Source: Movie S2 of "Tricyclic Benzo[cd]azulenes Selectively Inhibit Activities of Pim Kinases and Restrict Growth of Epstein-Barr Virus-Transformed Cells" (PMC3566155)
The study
The authors make small molecules called benzo[cd]azulenes, test them as inhibitors of Pim kinases (Pim-1, -2, -3), and examine their effects on cultured cells, including survival, proliferation and motility.

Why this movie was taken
It belongs to the scratch wound assays on PC-3 human prostate adenocarcinoma cells. In the described protocol, confluent cells are treated with 10 µM compound 1a in DMSO, and two hours later scratched with a 200 µL pipette tip. This is the 1a-treated culture; Movie S1 is the DMSO control. Single panel, transmitted-light greyscale, no fluorescent marker named. The central band is shown light and both sides dark; the border is in the same place in the first and last frames. This shading is probably an overlay marking the initial wound, but the paper does not explain it. Printed clock: day 0, 0:00 to day 1, 22:00 (46 h); 25 frames, so probably about 2 h apart. Scale bar 300 µm.

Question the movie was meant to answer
How do PC-3 cells treated with 1a behave around a scratch wound over time, for comparison with the DMSO control?

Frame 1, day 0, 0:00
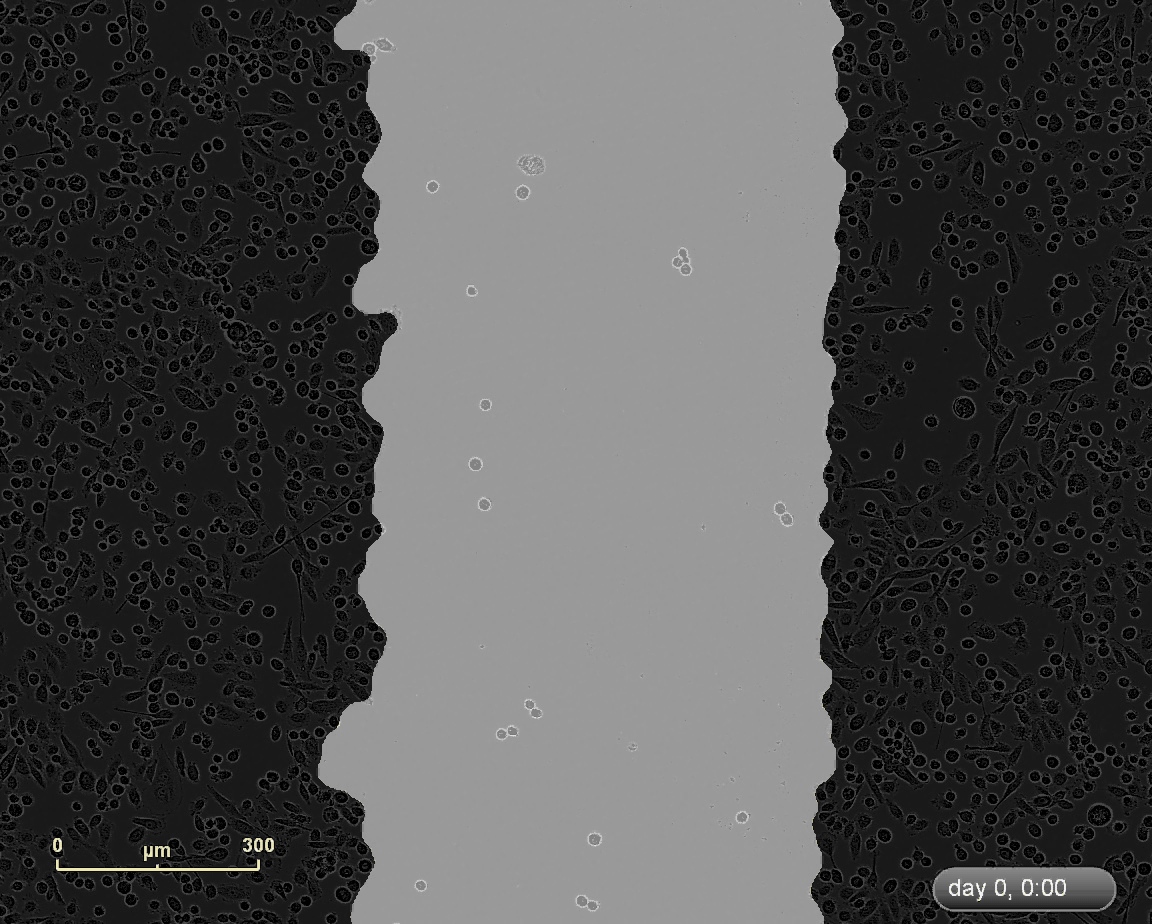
PC-3 cells are a metastasis-derived prostate carcinoma line whose cells crawl by extending actin-rich lamellipodia, gripping the substrate through integrins and pulling up the rear. A scratch gives cells at the margin free space, and in such assays they normally spread, polarise and advance, with division behind them adding cells. Pim kinases are constitutively active serine/threonine kinases that, in other work, support survival (for example by phosphorylating Bad) and prostate cancer cell motility, partly through NFATc1. Compound 1a, present for about two hours before scratching, tests how far closure depends on that activity, although slower closure alone would not separate motility from adhesion, growth or survival.

The wound is fresh: a gap of nearly 700 µm holds only scattered round, bright-rimmed cells and small clusters, probably loosened by the tip, and no lamellipodia visibly reach into it. Behind both margins, many cells are round and weakly spread, mixed with flat or spindle-shaped ones and a few very large cells. Bare patches, especially beside the wound in the close-up, show that this is not a sealed sheet, so cells can probably move individually. The rounding could reflect incomplete spreading, scratch damage or early drug action; one frame cannot decide.

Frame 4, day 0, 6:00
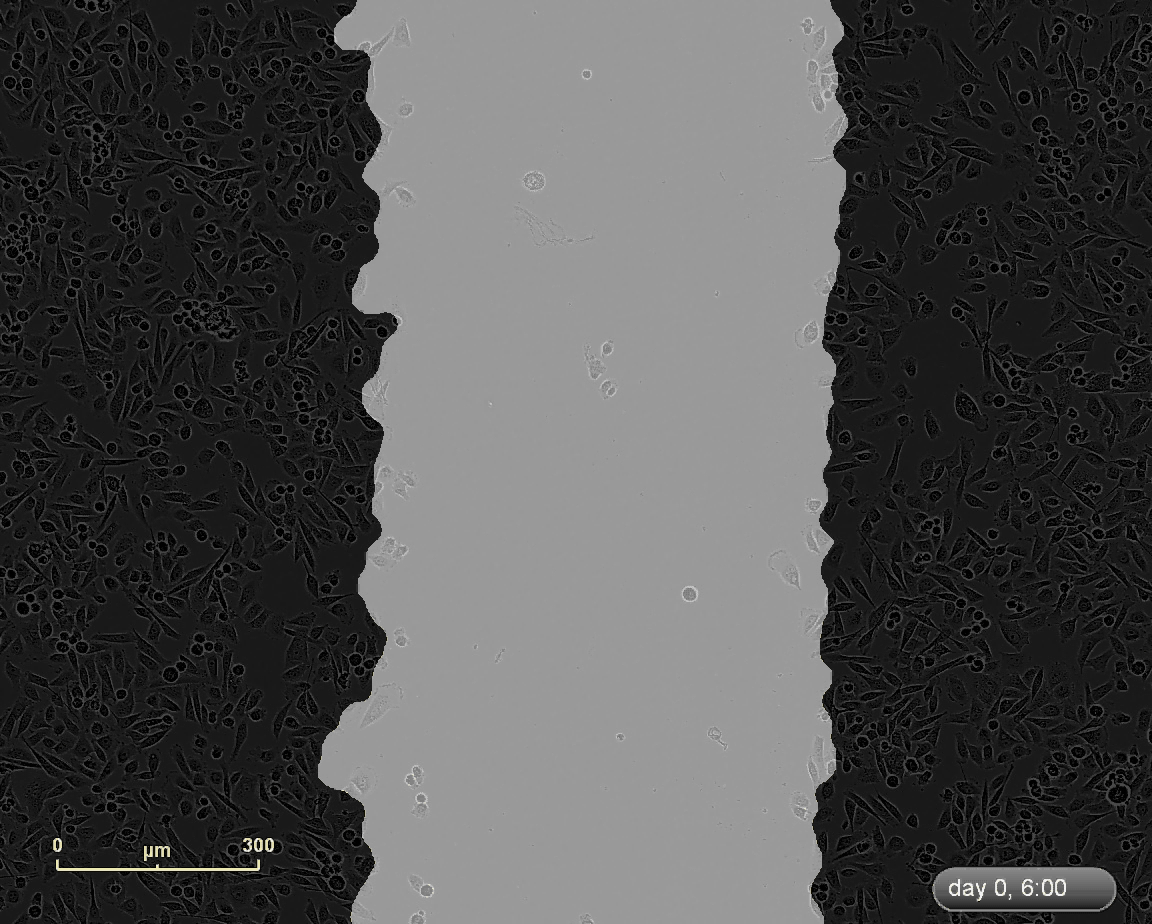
The PC-3 cells have regained their grip on the substrate and begun to migrate: behind both margins, most round cells have flattened into spindles and polygons. Much of this happens by 2–4 h, probably as integrin adhesions mature and actin pushes the edges outward; one very large round cell near the far margin becomes drop-shaped only by 6 h. The early rounding was therefore largely reversible, which favours incomplete spreading or handling stress over lasting drug toxicity, and 1a plainly does not prevent adhesion or polarisation.

Individual cells, rather than a continuous sheet, now enter the wound, mostly reaching about 30–60 µm beyond the original margins. Most of the gap stays empty. Most of the loose cells left in it have gone or shifted, so they were barely attached and contribute little to closure. Behind the margins, some round cells gather in clumps, perhaps poorly attached or dying. Whether 1a has slowed this entry needs the DMSO control.

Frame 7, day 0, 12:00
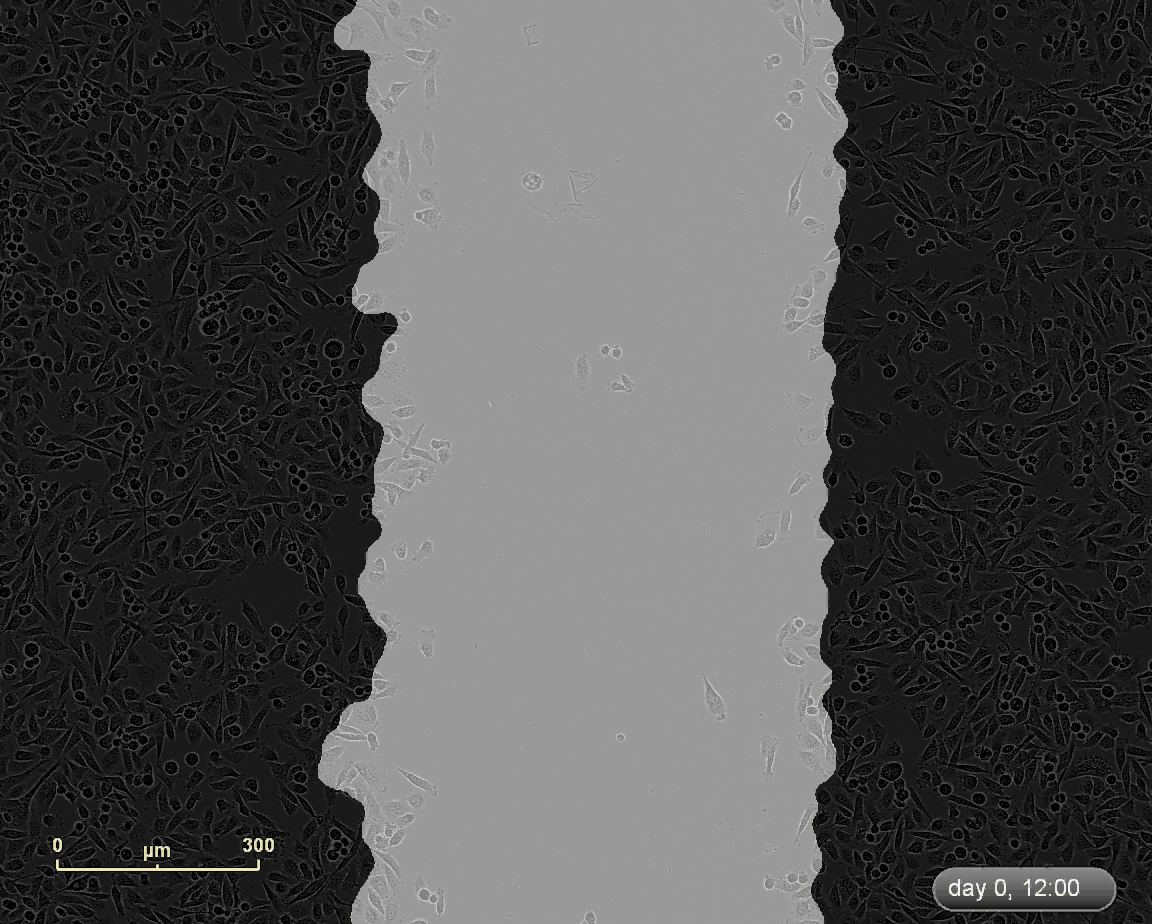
The PC-3 cells are now invading the wound as individuals, so 1a has not stopped the actin–adhesion cycle that drives crawling. More flattened and spindle-shaped cells have entered from both margins, with front-runners roughly 90–110 µm beyond the original edges, up from 30–60 µm. That is a net gain of only about 5–10 µm/h, and most of the gap is still empty.

Slow advance partly reflects poor directionality. One round cell stranded in the gap spreads by 8 h, becomes a spindle and crawls over 100 µm by 12 h, mostly along the wound. This corrects my view that the loose cells barely matter: some are viable and motile. Another round cell in the gap appears as a touching pair at 12 h, probably a division.

Behind the margin, a large clump shrinks, through spreading or detachment, and bare patches partly fill, so some movement and growth probably goes into filling them. Only the DMSO control can show whether 1a reduces speed.

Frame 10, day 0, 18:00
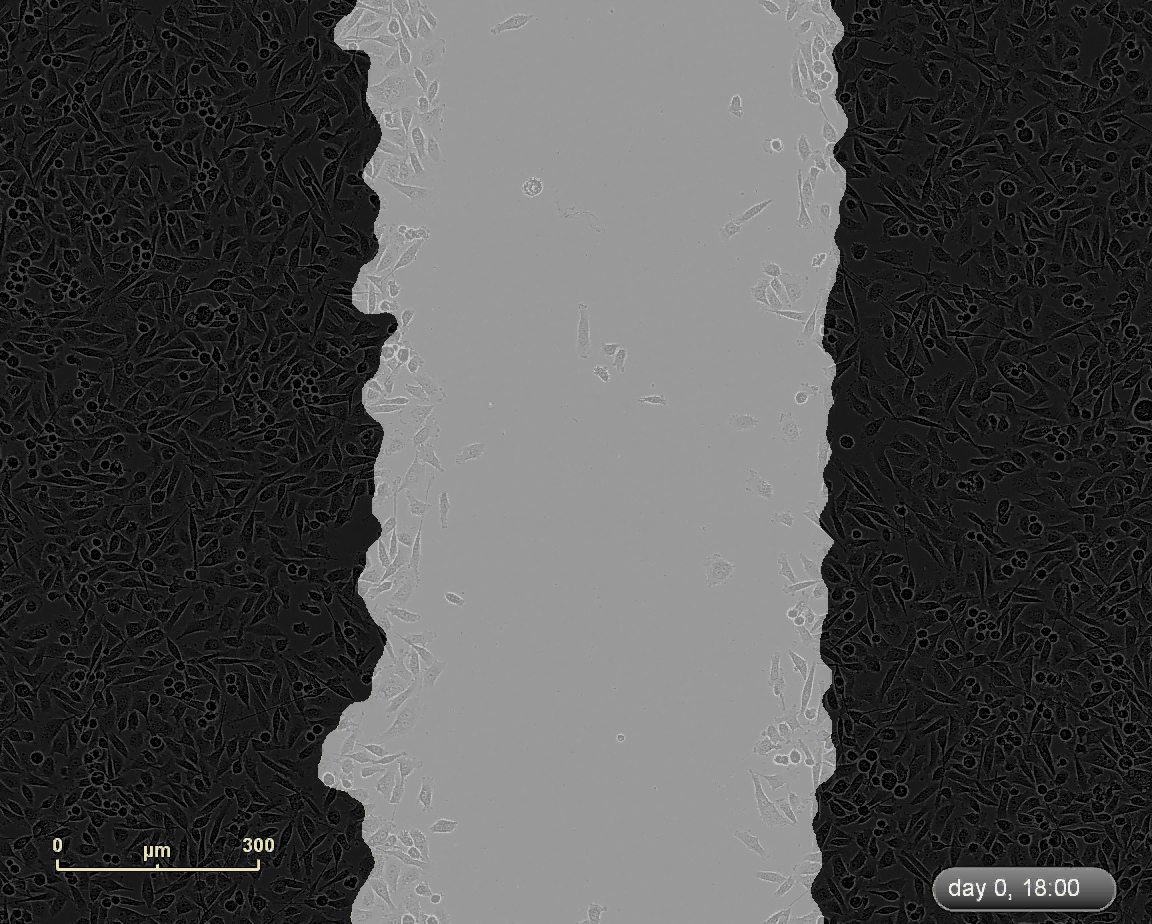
The PC-3 cells keep filling the wound edge by individual migration. Isolated leaders from both margins now sit about 130–150 µm beyond the original borders, and the strip behind them is visibly more populated, although the centre stays mostly empty. Net front advance remains only about 5–7 µm/h, yet one spindle near the far margin gains roughly 70 µm between 12 and 16 h, then stalls. Slow closure therefore probably reflects short, poorly sustained runs rather than an inability to crawl under 1a.

In the gap, the touching round pair has flattened into separate cells, supporting the earlier reading of a division, with daughters re-spreading. Another cell leaves that group, whereas a round, granular cell higher in the gap has neither spread nor moved, so it may be dying.

Bare patches behind both margins have largely filled, so migration and perhaps proliferation continue there as well. Round-cell clumps persist, and single frames cannot separate mitotic rounding from poor attachment or death.

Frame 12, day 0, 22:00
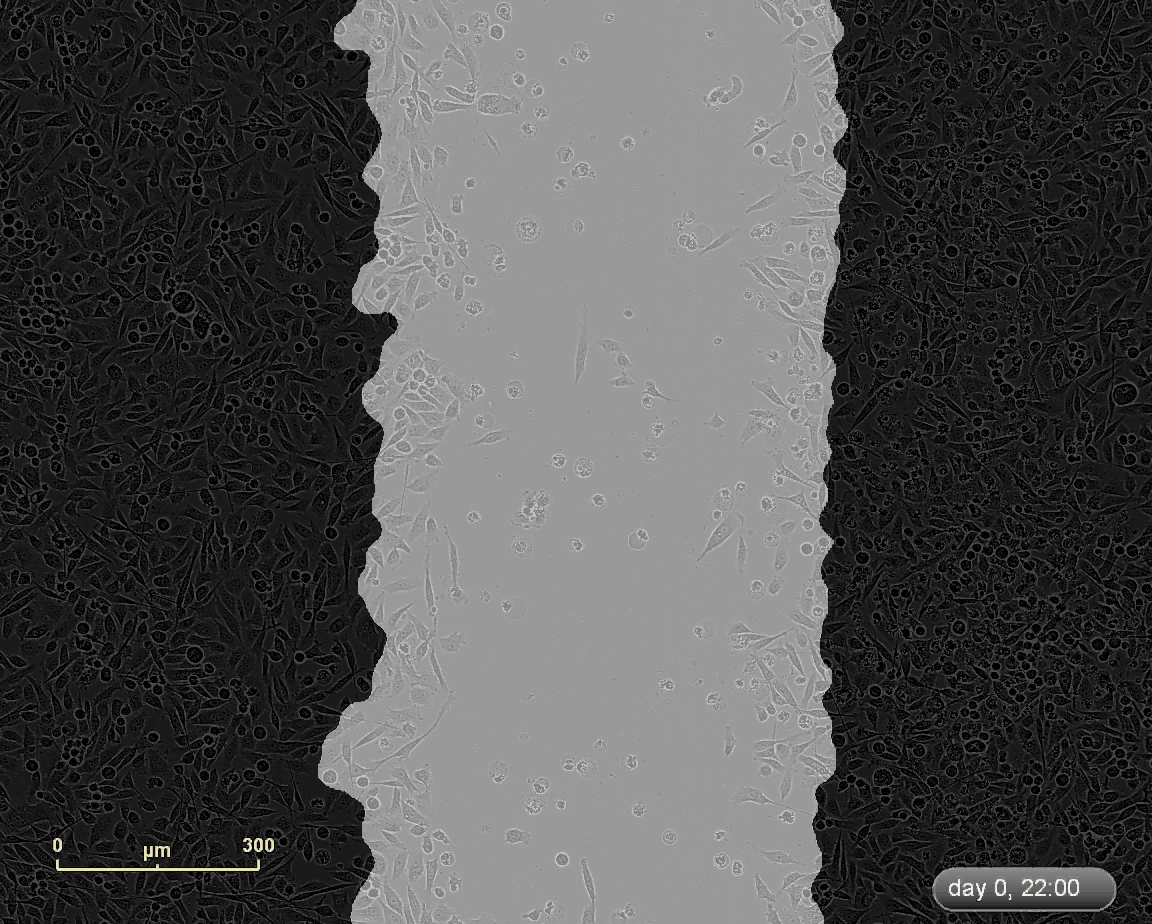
Dead or poorly attached PC-3 cells have probably been shed and have settled from the medium, while the attached population keeps migrating slowly. Between 20:00 and 22:00, dozens of round, often granular cells appear across the whole gap and more densely over the far margin. They lie hundreds of micrometres from either front, too far to have crawled there in 2 h, and are too numerous to come from divisions in the gap. Their granularity suggests blebbing or degeneration. A medium or plate disturbance could have spread cells shed over many hours, so their sudden arrival does not date a burst of death or show that 1a caused it.

Beneath them, many cells remain spread and spindle-shaped. One spindle in the mid-gap lengthens from about 80 to 120 µm, and leaders now reach roughly 160–170 µm past both borders. Real closure therefore continues at about the earlier pace; the settled cells should not be counted as invasion.

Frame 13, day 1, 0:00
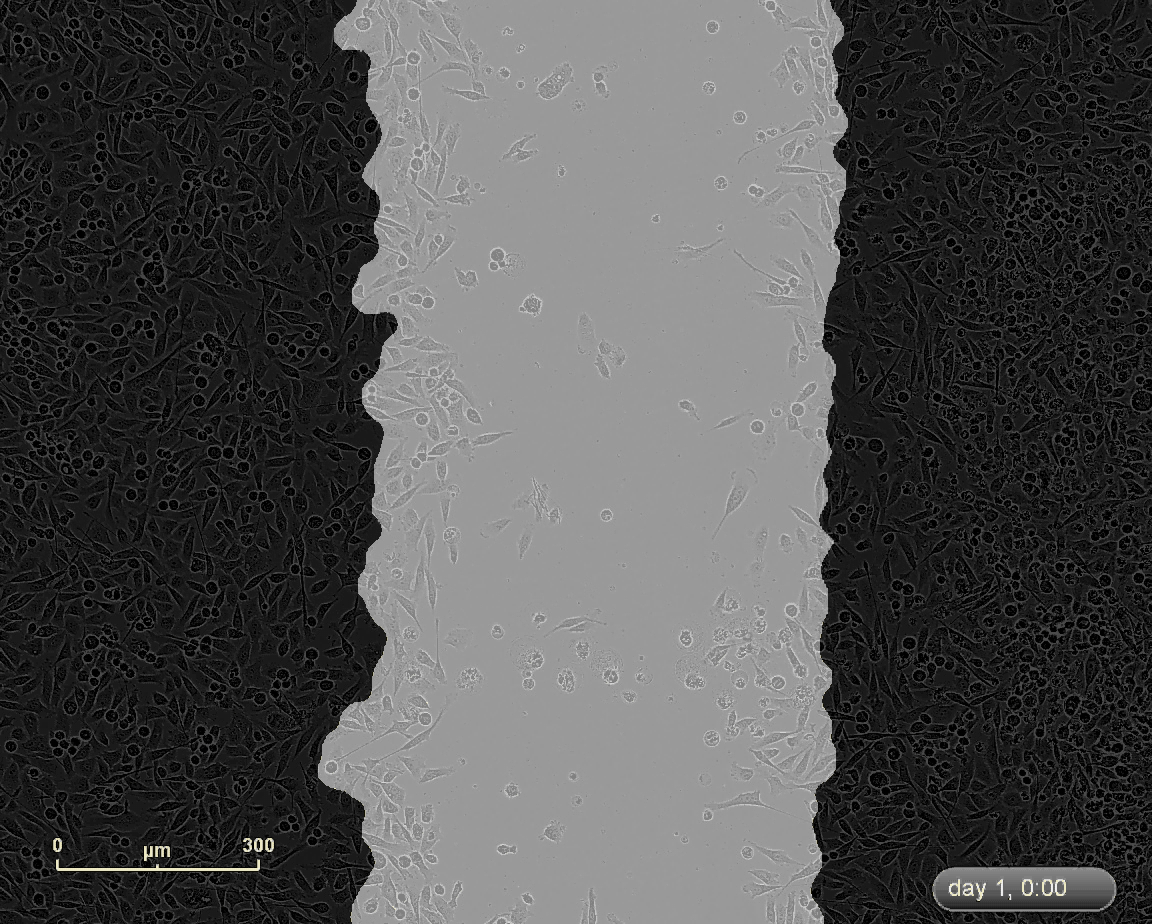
The loose PC-3 cells are being carried along rather than attaching. Fewer round, granular cells lie deep in the gap than at 22:00, by about a third, and those left have regrouped, mainly in a band across the lower part of the wound and in a dense field farther behind the far margin. Moving so far in 2 h suggests passive drift, so "settled" was too strong. Several now show a collapsed, granular core set off-centre in a pale swollen envelope, which fits late cell death with a failing membrane better than mere loss of grip, though no death marker reports it and it does not establish 1a as the cause.

The attached cells remain motile. A large spindle ahead of the far margin has moved about 50 µm, mainly along the wound, with a broad leading lamella and a thin tail, so its cytoskeleton is polarised but not aimed at closure. The long mid-gap spindle has shortened by about half, while spread cells now appear where a granular cluster lay, perhaps previously hidden beneath it. Leading cells extend roughly 170–200 µm past the original borders, leaving the centre mostly open.

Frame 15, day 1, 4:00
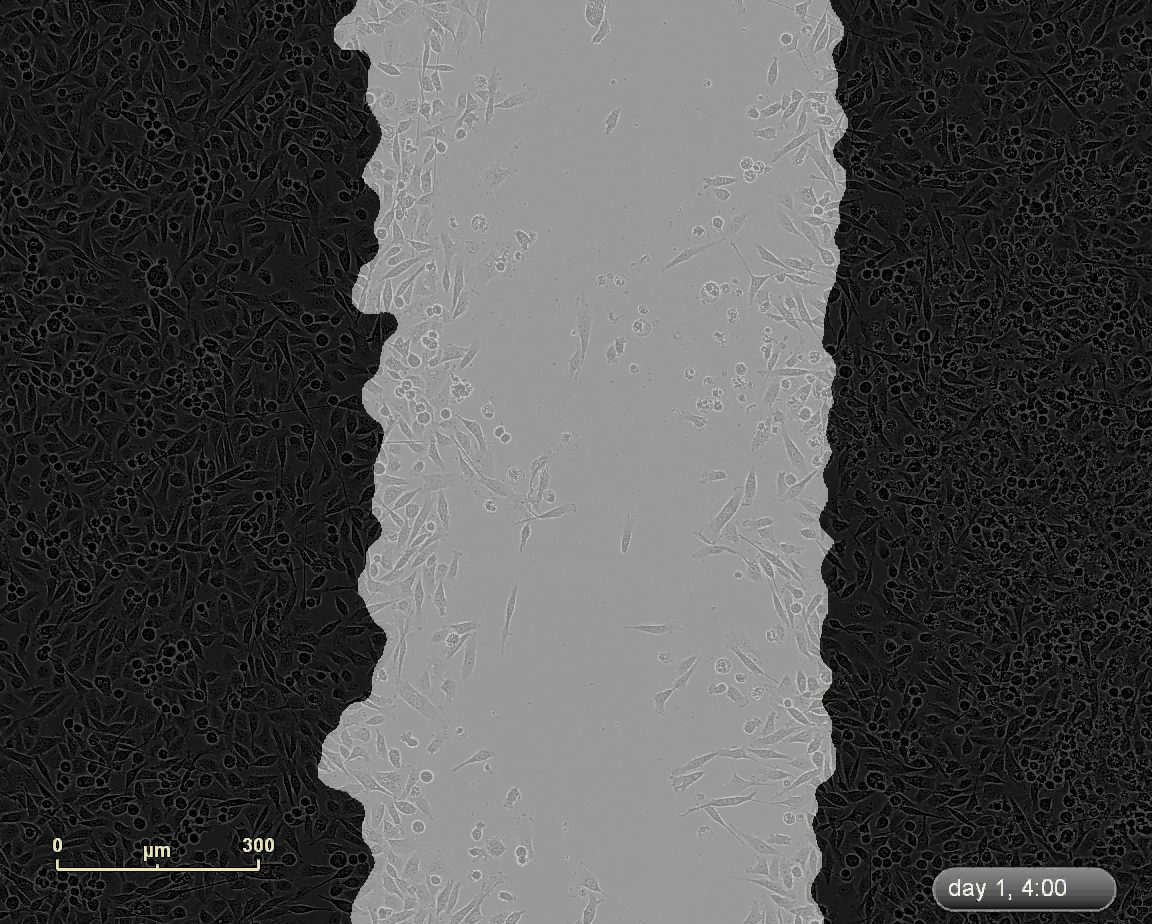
The PC-3 cells can sustain fast, straight crawling under 1a. What appears to be one spindle in the open centre travels about 110 µm over 4 h, straight across the wound toward the far margin, in 2 h steps of roughly 45 and 65 µm, with its broad end leading and a tapered tail behind. It starts out overlapping a second cell, so its first position is less certain. That is nearly 30 µm/h, so my earlier emphasis on short, poorly sustained runs does not apply to every cell. Other gap spindles move mainly along the wound, and one elongated mid-gap cell barely moves. Leaders advance at about their usual pace, to roughly 190–230 µm past the original borders, and more spread cells fill in behind them. Closure therefore probably depends on how many cells polarise across the gap, besides how fast each crawls.

The granular cells continue to drift: the lower band clears by 2:00, and similar cells lie higher in the gap and closer behind the far margin, consistent with unattached, probably dying cells. Where the band cleared, long spindles extend from the far margin, some perhaps previously hidden. The shed cells neither block migration visibly nor identify 1a as their cause.

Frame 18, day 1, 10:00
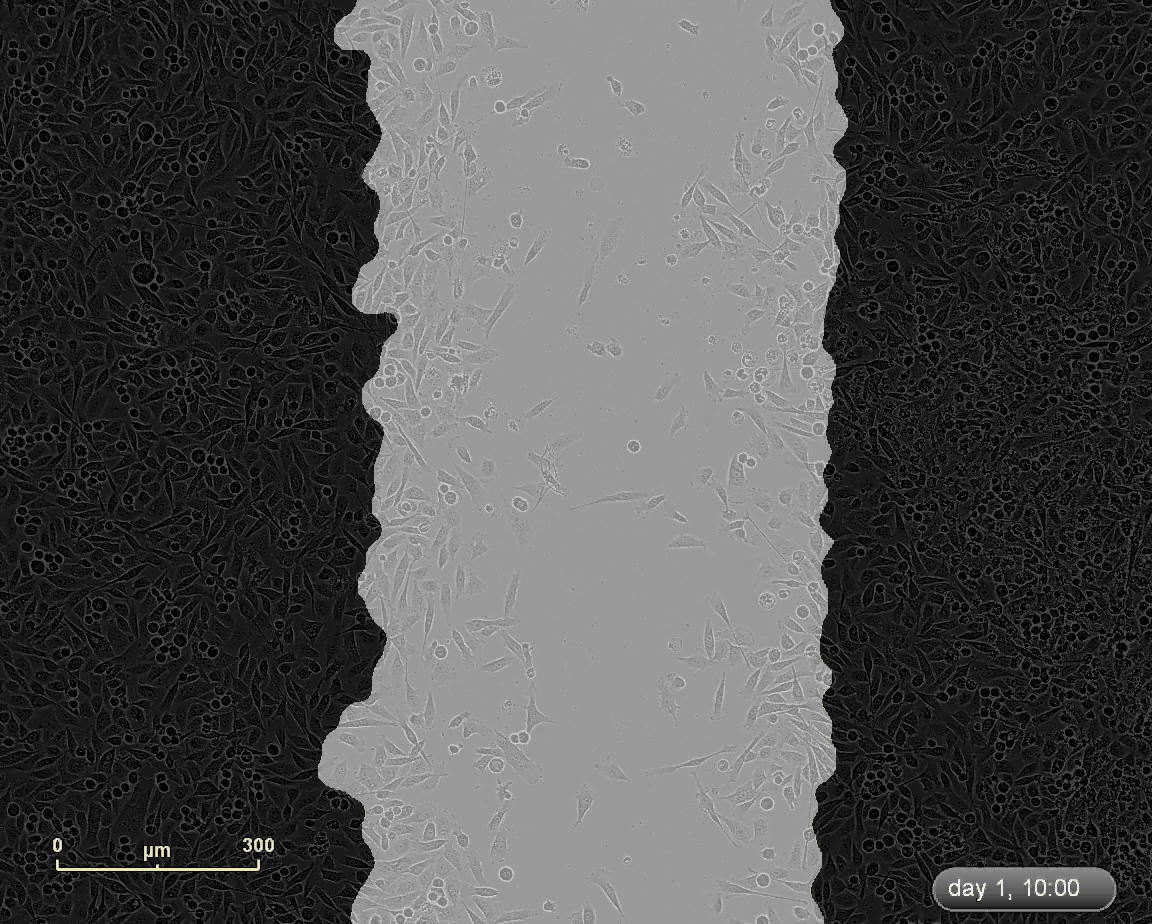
The PC-3 cells are now populating the wound centre one by one, still under 1a. A long spindle leaves a loose group ahead of the near margin and crosses the midline. Its leading tip gains roughly 120 µm in 6 h, about 20 µm/h, with a thin tail trailing behind, as expected when actin protrusion at one end outpaces rear release. Other spread cells occupy the once-empty space around it. The elongated mid-gap cell I described as barely moving shifts about 100 µm along the wound, mostly after 6:00, so it was pausing rather than immobilised; persistence varies over time within a cell as well as between cells.

The leaders of the denser fronts lie roughly 230–260 µm past the original borders, and a sparse central strip remains. Granular cells reappear in the gap near the far margin by 8:00, then mostly leave by 10:00, again consistent with drifting, probably dying cells. Many persist over the far sheet, but attached cells there remain well spread, so the loss is not wholesale. Only the DMSO control can show whether 1a has reduced speed or survival.

